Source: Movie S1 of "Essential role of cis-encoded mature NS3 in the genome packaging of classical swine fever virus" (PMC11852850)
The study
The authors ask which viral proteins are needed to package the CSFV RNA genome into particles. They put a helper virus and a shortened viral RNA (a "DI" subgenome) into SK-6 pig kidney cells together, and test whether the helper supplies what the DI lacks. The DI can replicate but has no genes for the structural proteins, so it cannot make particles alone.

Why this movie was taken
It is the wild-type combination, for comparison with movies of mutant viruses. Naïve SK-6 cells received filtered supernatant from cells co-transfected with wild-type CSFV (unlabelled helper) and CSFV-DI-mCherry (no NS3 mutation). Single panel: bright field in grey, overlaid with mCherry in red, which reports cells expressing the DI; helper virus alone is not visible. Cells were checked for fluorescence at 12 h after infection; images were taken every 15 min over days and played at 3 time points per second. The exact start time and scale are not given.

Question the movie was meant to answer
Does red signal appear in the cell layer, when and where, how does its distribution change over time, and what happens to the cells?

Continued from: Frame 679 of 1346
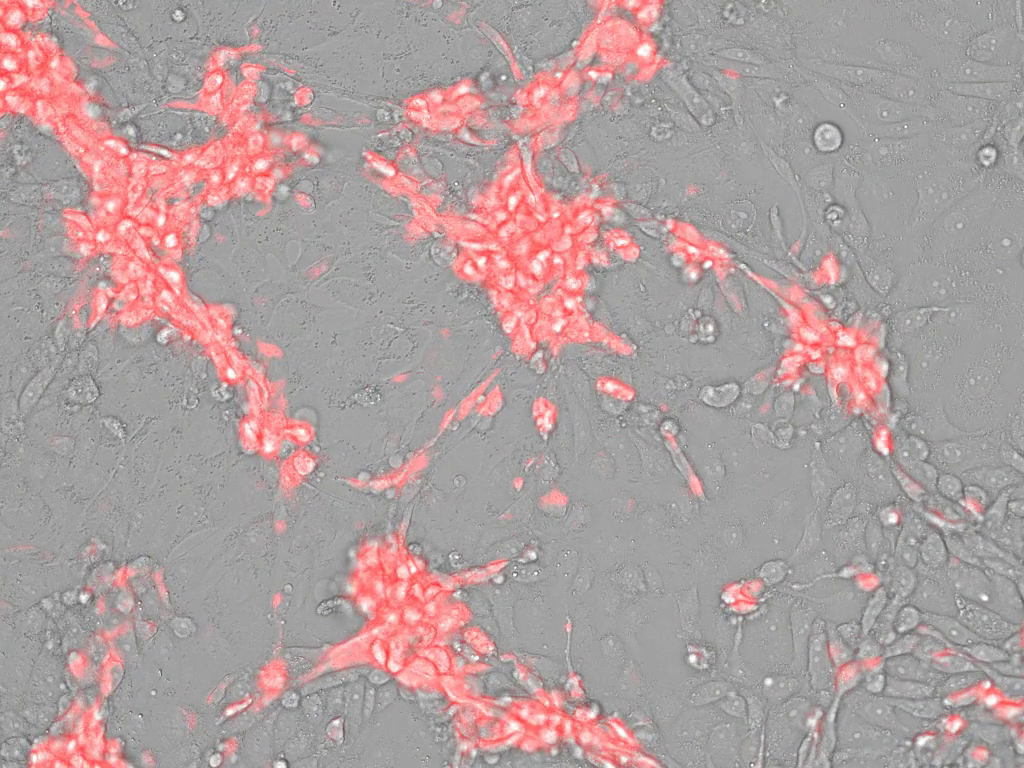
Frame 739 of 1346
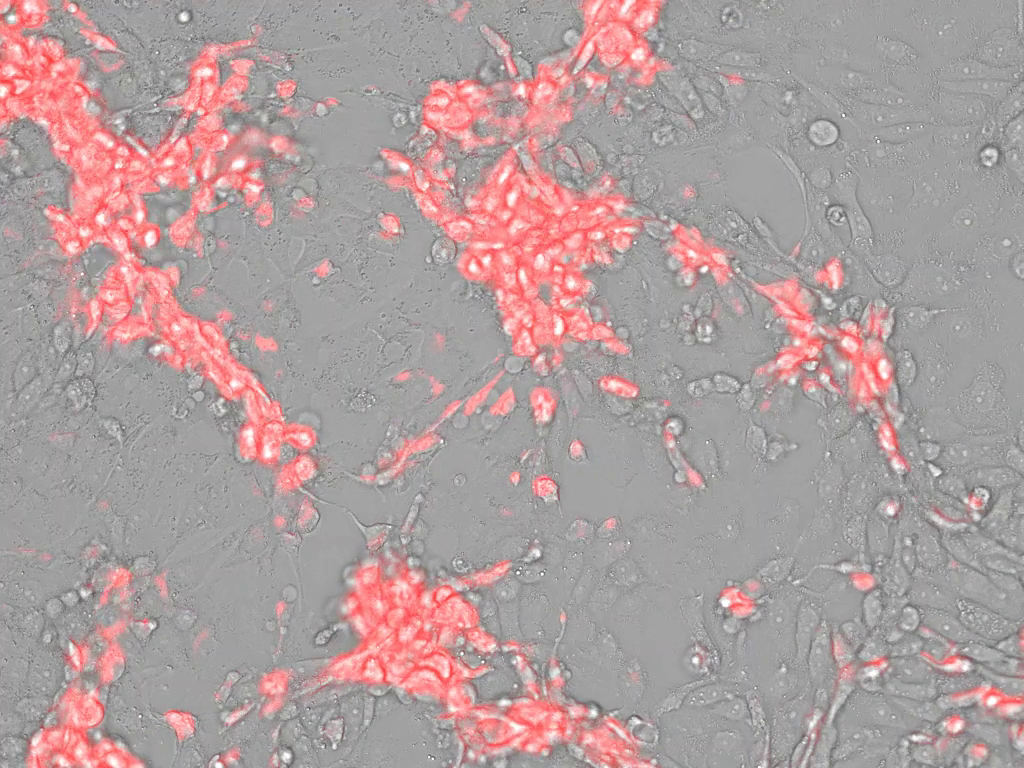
The DI-positive network is still coming apart mechanically, and the tearing now reaches inside the main clusters. In the left cluster, small gaps open slowly below the side branch. Late in the interval they widen abruptly: the branch splits into separate cells, and the trunk narrows to a thin waist above the lower cord. The separating cells stay bright, so adhesions are probably failing under contractile tension, with reporter retained.

The flat layer is failing too. Unlike a general softening of focus, smooth patches with sharp edges widen between the founder's cluster and the lower focus and appear beyond the founder's right arm; cells beside them retract, some hanging on by thin processes. This looks like bare substrate.

Few cells are newly positive. One faint flat cell contracts early into a small bright body, which may concentrate existing mCherry, and a brighter cell appears by the lower-left focus. Detachment affects mCherry-negative cells as well. In the companion recording that pairs wild-type helper with a mutant DI, where very few cells express the DI, the crowded layer is still attached at this stage. That favours a link to DI spread over culture age alone, though it is a single field and helper is invisible in both.

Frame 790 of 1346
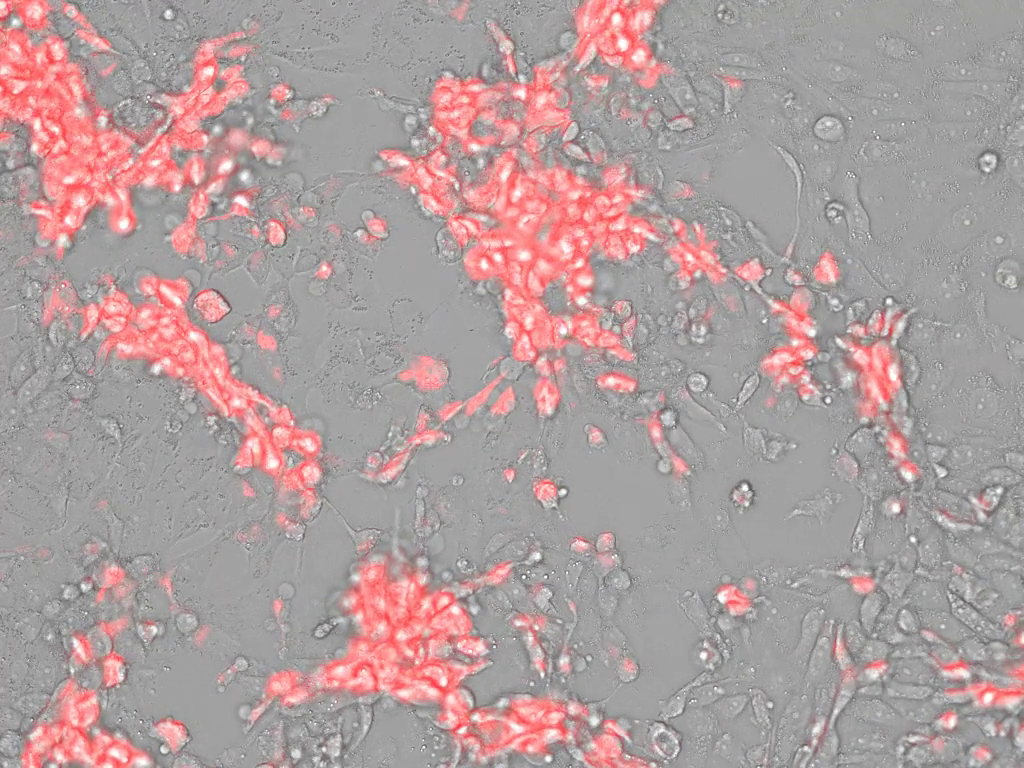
The left DI-positive cord now fails completely at its waist. The narrowing stretches to a thin column of cells, which then parts quickly. Both stumps draw back into compact, rounded ends and stay brightly mCherry-positive, so recoil under contractile tension explains the gap better than lysis or lost DI expression. One cell then peels off the lower cord and remains a positive, granular, angular body, probably detached or stressed.

The founder's right-hand cluster splits in two at nearly the same time, slightly earlier, and the halves draw apart afterwards. Two separate links failing within about an hour suggests that tension and weakening adhesion are general across the layer rather than local to one cord. Bare substrate widens where layer cells retract, and negative rounded bodies persist, so detachment involves more than the visibly DI-expressing cells.

New spread is sparse. A dim area beside the founder's lower-left arm gradually becomes a broad positive cell or small group, by reporter accumulation, cells gathering, or both. Spread has now been slow for only about half a day, too short to imply that flat cells resist infection.

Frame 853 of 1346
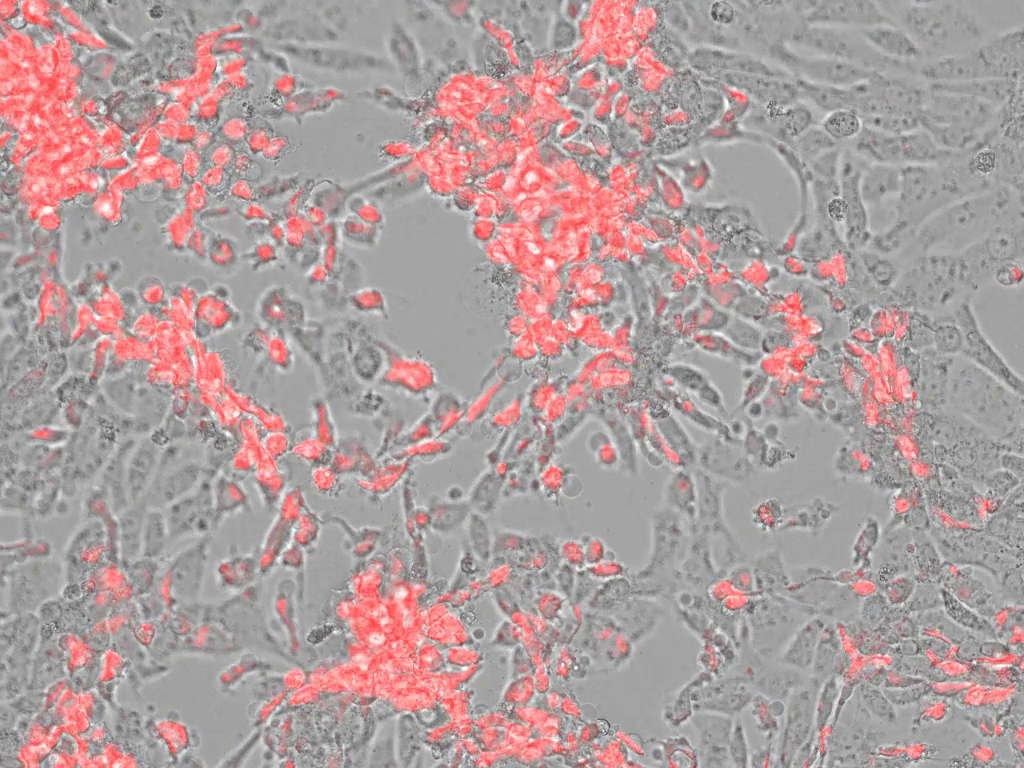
The negative-looking flat cells are now pulling off the substrate, and at least one proves to carry the DI. Left of the founder's cluster, a broad, almost mCherry-negative cell on the rim of a hole contracts midway, within about one imaging interval, into a small positive body, and a flat sheet beside it draws back. The hole was already open and simply widens. Thinly spread reporter was probably concentrated by contraction, since the change is too quick for much new mCherry to be made and mature, so flat cells are not simply uninfected.

The lower end of the torn left cord loosens later: positive cells move out singly and some elongate toward the lower focus. They are probably migrating as cell contacts fail, keeping mCherry and so remaining possible carriers of infection. The main clusters stay bright, without general lysis.

An early focus change makes many small positive cells and the surrounding layer clearer, so their apparent gain is not a burst of spread. It also shows that some areas I read as bare hold flat cells, although the sharp-edged holes are real.

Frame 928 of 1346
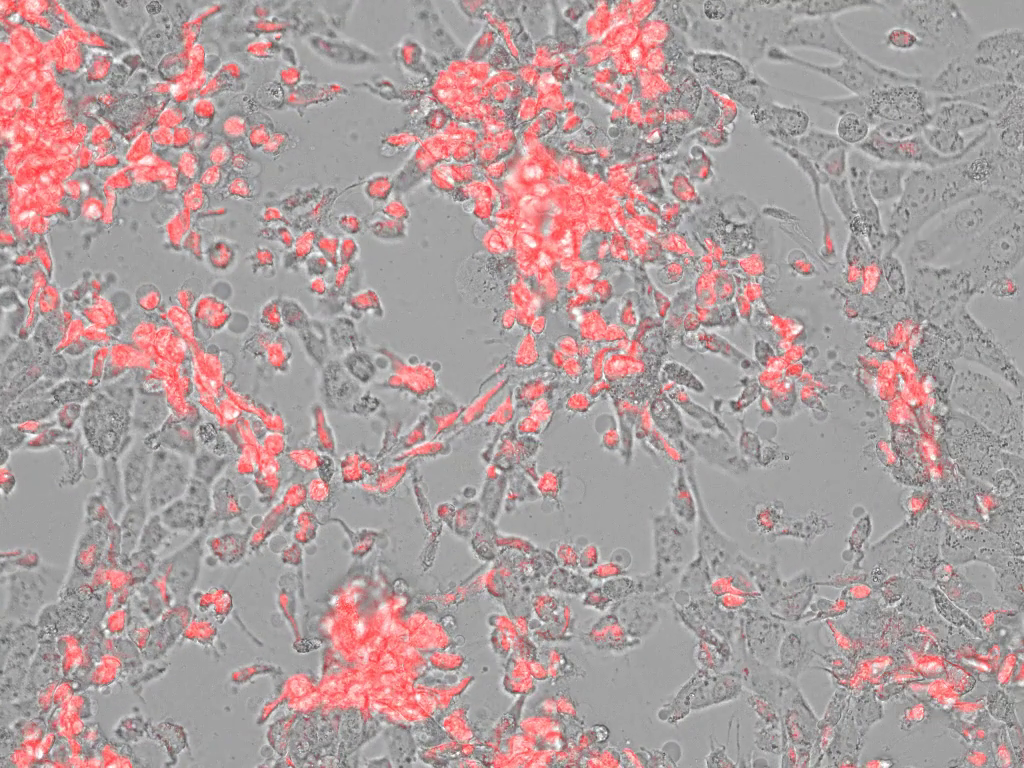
The layer keeps failing as single SK-6 cells lose their grip, and this again unmasks DI carried by spread cells. Between the torn left cord and the founder's lower-left arm, a broad, dim cell rounds into a compact bright body early in the interval. A second dim cell, left of the lower focus, contracts shortly afterwards, leaving a thin trailing fibre. These quick shape changes, against slow reporter accumulation, suggest that concentration of existing mCherry explains most of the brightening. Some small late positive bodies I counted as new spread may therefore have been infected earlier.

The founder's cluster and the lower focus bulge out of the focal plane, so positive cells are probably piling into mounds as their edges pull inward. A strand on the lower focus's right thins.

Among the negative flat cells at upper right, a rounded positive cell appears midway and stays; it could be a contracted resident or a drifting cell that settled. Holes widen there too. Main clusters remain bright, without general lysis.

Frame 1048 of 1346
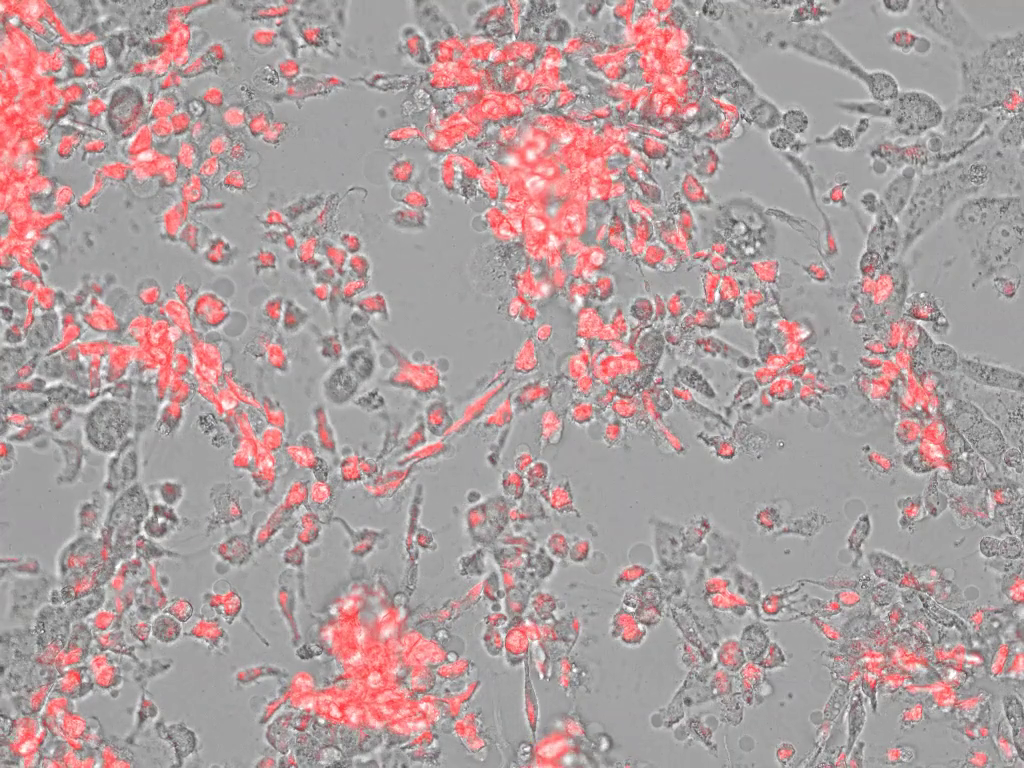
The remaining layer is now collapsing, and mCherry-negative SK-6 cells fail along with positive ones. The cell column below the founder's cluster parts early. The tether toward the lower-right layer thins to a thread and is then lost, so separate holes merge. Upper-right flat cells progressively retract into smooth or granular spheres on thin stalks; those below the left cord withdraw later. Adhesion failure under tension explains the tearing, while the swollen spheres probably mark dying cells.

DI spread adds little visible. Positive cells near the lower-right layer contract into compact bodies, concentrating reporter they already held, and a gap opens late in the founder's right-hand cluster. The main clusters stay bright, but mCherry is stable and can remain in dying cells, so brightness does not prove viability.

The DI is a strong candidate for the damage: in other work, CSFV DI subgenomes that make much free NS3 kill the cells they replicate in, within a day or two of transfection (PMC8310069). Loss of negative-looking cells fits DI expressed below detection, or being pulled off by contracting neighbours. In the companion recording of a mutant DI with the same helper, most cells are still in place at this stage, although they look increasingly granular, so culture age may contribute. No uninfected control is shown.

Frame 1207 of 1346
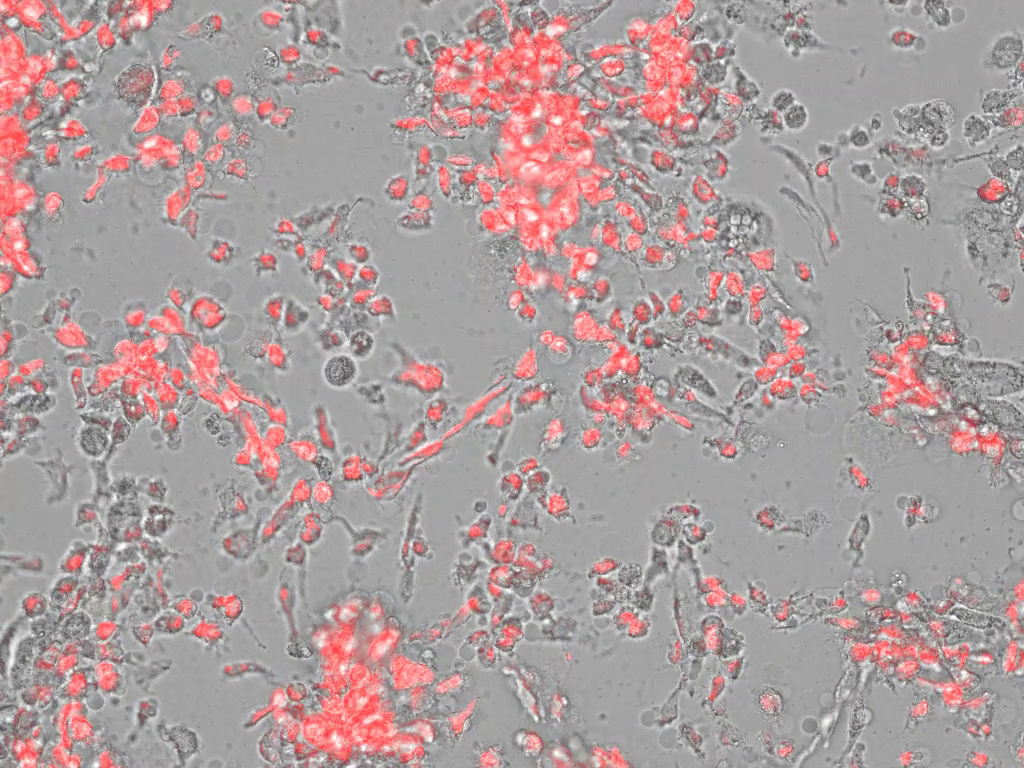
Most of the remaining mCherry-negative flat SK-6 cells are now collapsing, while DI spread appears essentially finished. The left cord's outer limb draws in and loses its link to the left edge first, and a swollen negative sphere beside it shrinks into a dark, irregular body, probably a dying cell. Later, and faster, the upper-right flat cells break up into granular bodies, and the positive column they anchored recoils into a compact mound. Left of the lower-right layer, a flat patch shrinks to a few stretched strands, again consistent with adhesions failing under tension. A few flat cells still hold on at the right edge.

No wave of newly positive cells appears, probably because few attached targets remain; the positive area instead shrinks slightly, from about 21% to 19% of the field, as cells contract and pile up.

Many isolated positive cells barely move or change shape, and some carry pale, mCherry-poor spheres that look like blebs. They are probably dying or already dead, with stable mCherry trapped inside, so persistent reporter does not prove viability or ongoing DI replication. The cause of death remains unresolved.

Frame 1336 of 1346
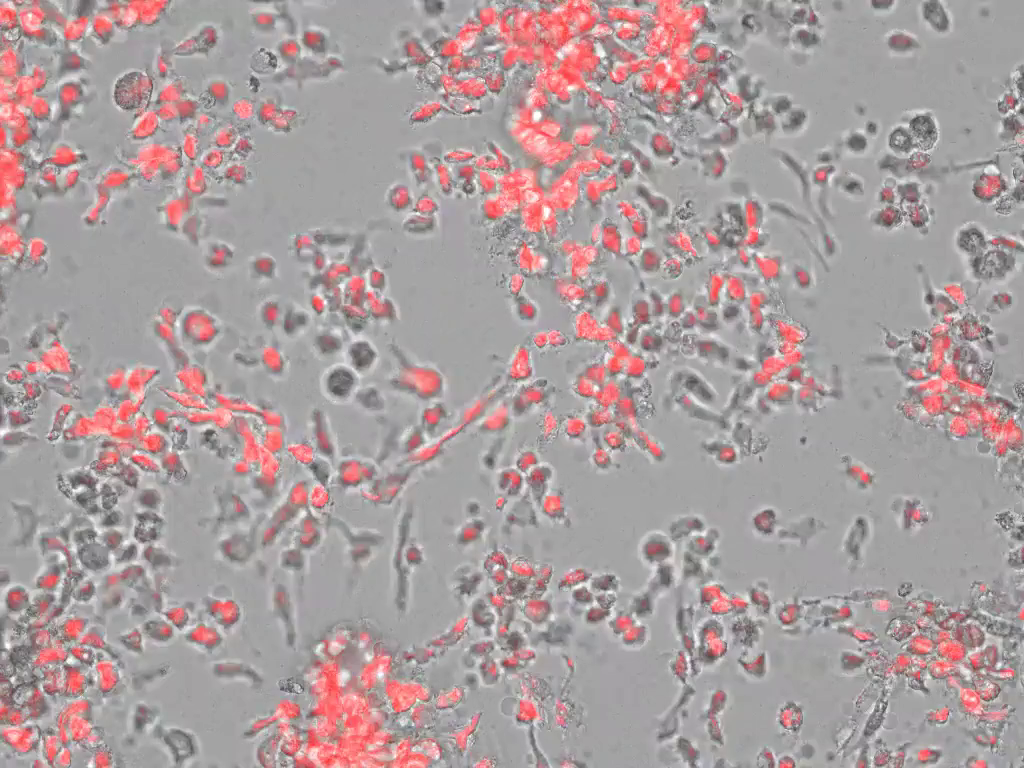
The culture has reached an end state: most DI-positive SK-6 cells no longer move, spread or divide, so they are probably dead or dying, with mCherry outlasting them. Isolated positive cells hold their places and shapes, and no new focus appears, so visible DI spread has ended.

The last flat cells at the right edge shrink gradually, and the positive cells attached to them are drawn in as a compact mass; those in the lower-right layer also contract. A few cells therefore still generated or transmitted tension. Some blebs fade slowly, perhaps as their membranes rupture.

Near the end the large upper mound breaks. Within about one imaging interval its middle opens, the upper part draws back toward the top focus and the lower part is left as a smaller clump, while the cells around it hardly change. This is a real mechanical failure, like the earlier cord breaks, and some cells probably came loose. It precedes the final abrupt focus change, which only softens the view.

Overall, the sequence supports helper-dependent DI packaging and spread before layer collapse. In the companion mutant recordings, with far fewer DI-positive cells, more of the layer remains at this time, yet many negative cells also look granular or retracted. Early tearing therefore goes with DI spread, while age or overgrowth probably contributes to the final death.

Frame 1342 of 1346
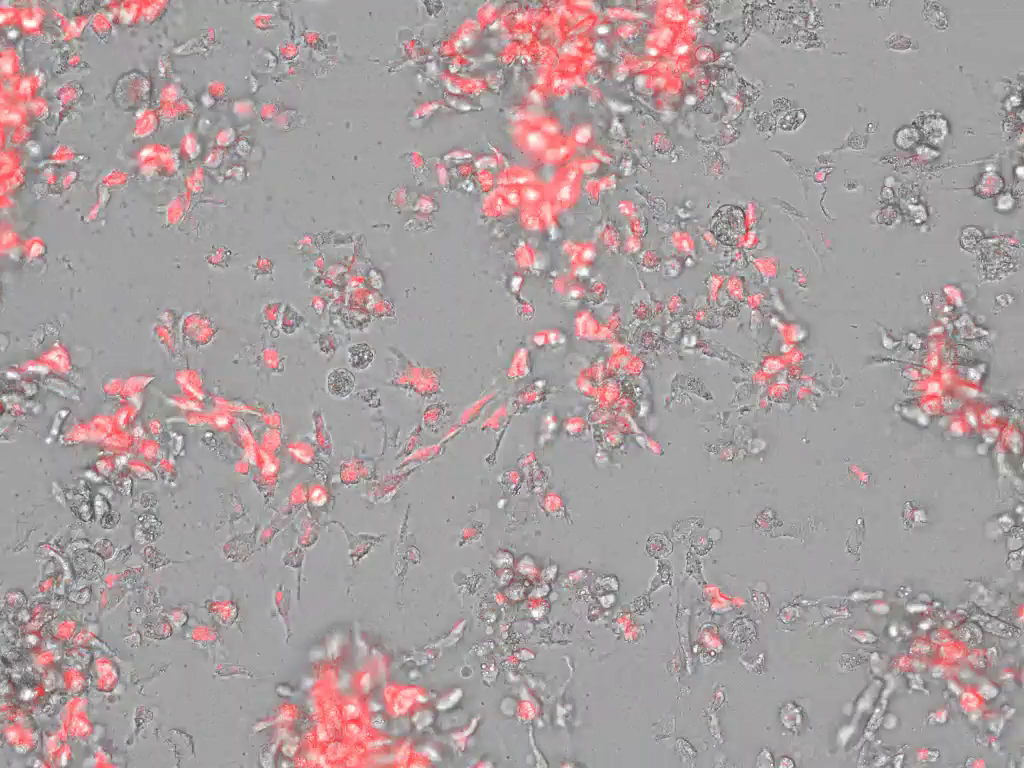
The culture remains in its end state: SK-6 cells keep their places, and no new DI-positive focus or further tearing is evident. The abrupt change in appearance comes from focus moving toward the substrate, so apparent gains or losses of mCherry in single cells are not evidence of altered DI expression.

The sharper view supports widespread cell death. Many attached remnants are ragged and granular, often with little mCherry, and some keep thin retraction fibres from their former spread shape. The swollen spheres contain coarse granules or vacuoles, probably reflecting failed volume control. The open areas still look largely cell-free apart from fibres and debris, confirming that substantial attachment was lost.

The brightest mounds blur at this focal plane, so their cells are piled well above the substrate. The upper mound stays in two pieces at this second focal plane too, which confirms that its break was a real separation and not a focus effect. Retained mCherry shows past DI expression, not survival.

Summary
CSFV copies its RNA in the cytoplasm. The DI supplies its own replication machinery, but needs helper structural proteins in the same cell to form particles. The file holds about 290 evenly stepped images, so at 15 min each it spans about 72 h, probably starting near the 12 h check. SK-6 cells with no visible mCherry at frame 1 (out of focus) gained one convincing DI-expressing cell by frame 22, distant positive cells about 6 h into the recording and cells flanking the founder about 2 h later. Positive area then rose from 1% of the field at frame 343 to 5.5% at 478, 11% at 529 and 18% at 571, steepest about 28 h in, and levelled off near 22%. Crowded cords carried expression between clusters, forming a transient network by 571. From about 32 h in (frame 600) the cords tore and recoiled while their cells stayed positive. From about 739 flat cells also detached, exposing substrate, and some contracted into small positive bodies. Positive and negative cells collapsed together by 1048–1207. The largest mound broke in two just before 1336. By 1336–1342 spread had visibly ended, and most remnants were probably dead or dying.

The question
Clearly for when and where mCherry appears; partly for mechanism and cell fate. Signal starts in one cell (7–22), arises at separate sites (172–175), grows as local foci with distant additions (343–478), and joins into cords and mounds (529–571) in one continuous acceleration. The layer then tears and collapses (600–1342). Neighbours brightening from dark, rather than inheriting bright reporter, favour repeated infection and thus helper-dependent packaging. Division, migration and clumping also shape the foci. The companion movies show much less DI spread: with the same helper and a mutant DI, positive area stays below 0.5% for about 48 h and ends near 4%; with a core-deleted mutant helper it peaks near 2%. Helper is invisible, and no helper-only or uninfected control is shown, so neither the packaging requirement nor the cause of death is established by these images alone.

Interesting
1. DI expression concentrates in crowded cords, while flat cells look mostly negative (343–679). Contact may favour transfer, or thickness may make reporter more visible. The crowding does not need the DI: in the core-deleted companion a mound forms before any mCherry and then becomes positive. Confidence: moderate for the pattern, low for the cause. Test: neutralising E2 antibody or viscous overlay, varied cell density, and co-staining of helper and DI RNA.

2. Nearly dark flat cells become bright positive bodies on contraction, within about one imaging interval (853–928). Thin spreading may hide DI expression, so visual counts could underestimate infection; the authors state that almost all cells were finally infected. Confidence: moderate; late reporter accumulation could contribute. Test: integrated mCherry per cell against a cytoplasmic volume dye, plus flow cytometry.

3. Cords recoil with mCherry retained, and negative cells also detach (600–1207). Mechanical adhesion failure seems to precede widespread death. In the companion with wild-type helper and little DI, the layer is still attached when this one tears, and its cells turn granular only late; in the core-deleted companion, small holes open near the DI focus and large ones only at the end. CSFV DI subgenomes are cytopathogenic in other work (PMC8310069). Confidence: fairly high for tearing, moderate that DI spread hastens it; culture age or overgrowth probably adds to the final death. Test: mock, helper-only and DI-replicon cultures with caspase and membrane-integrity dyes, with or without a myosin inhibitor.

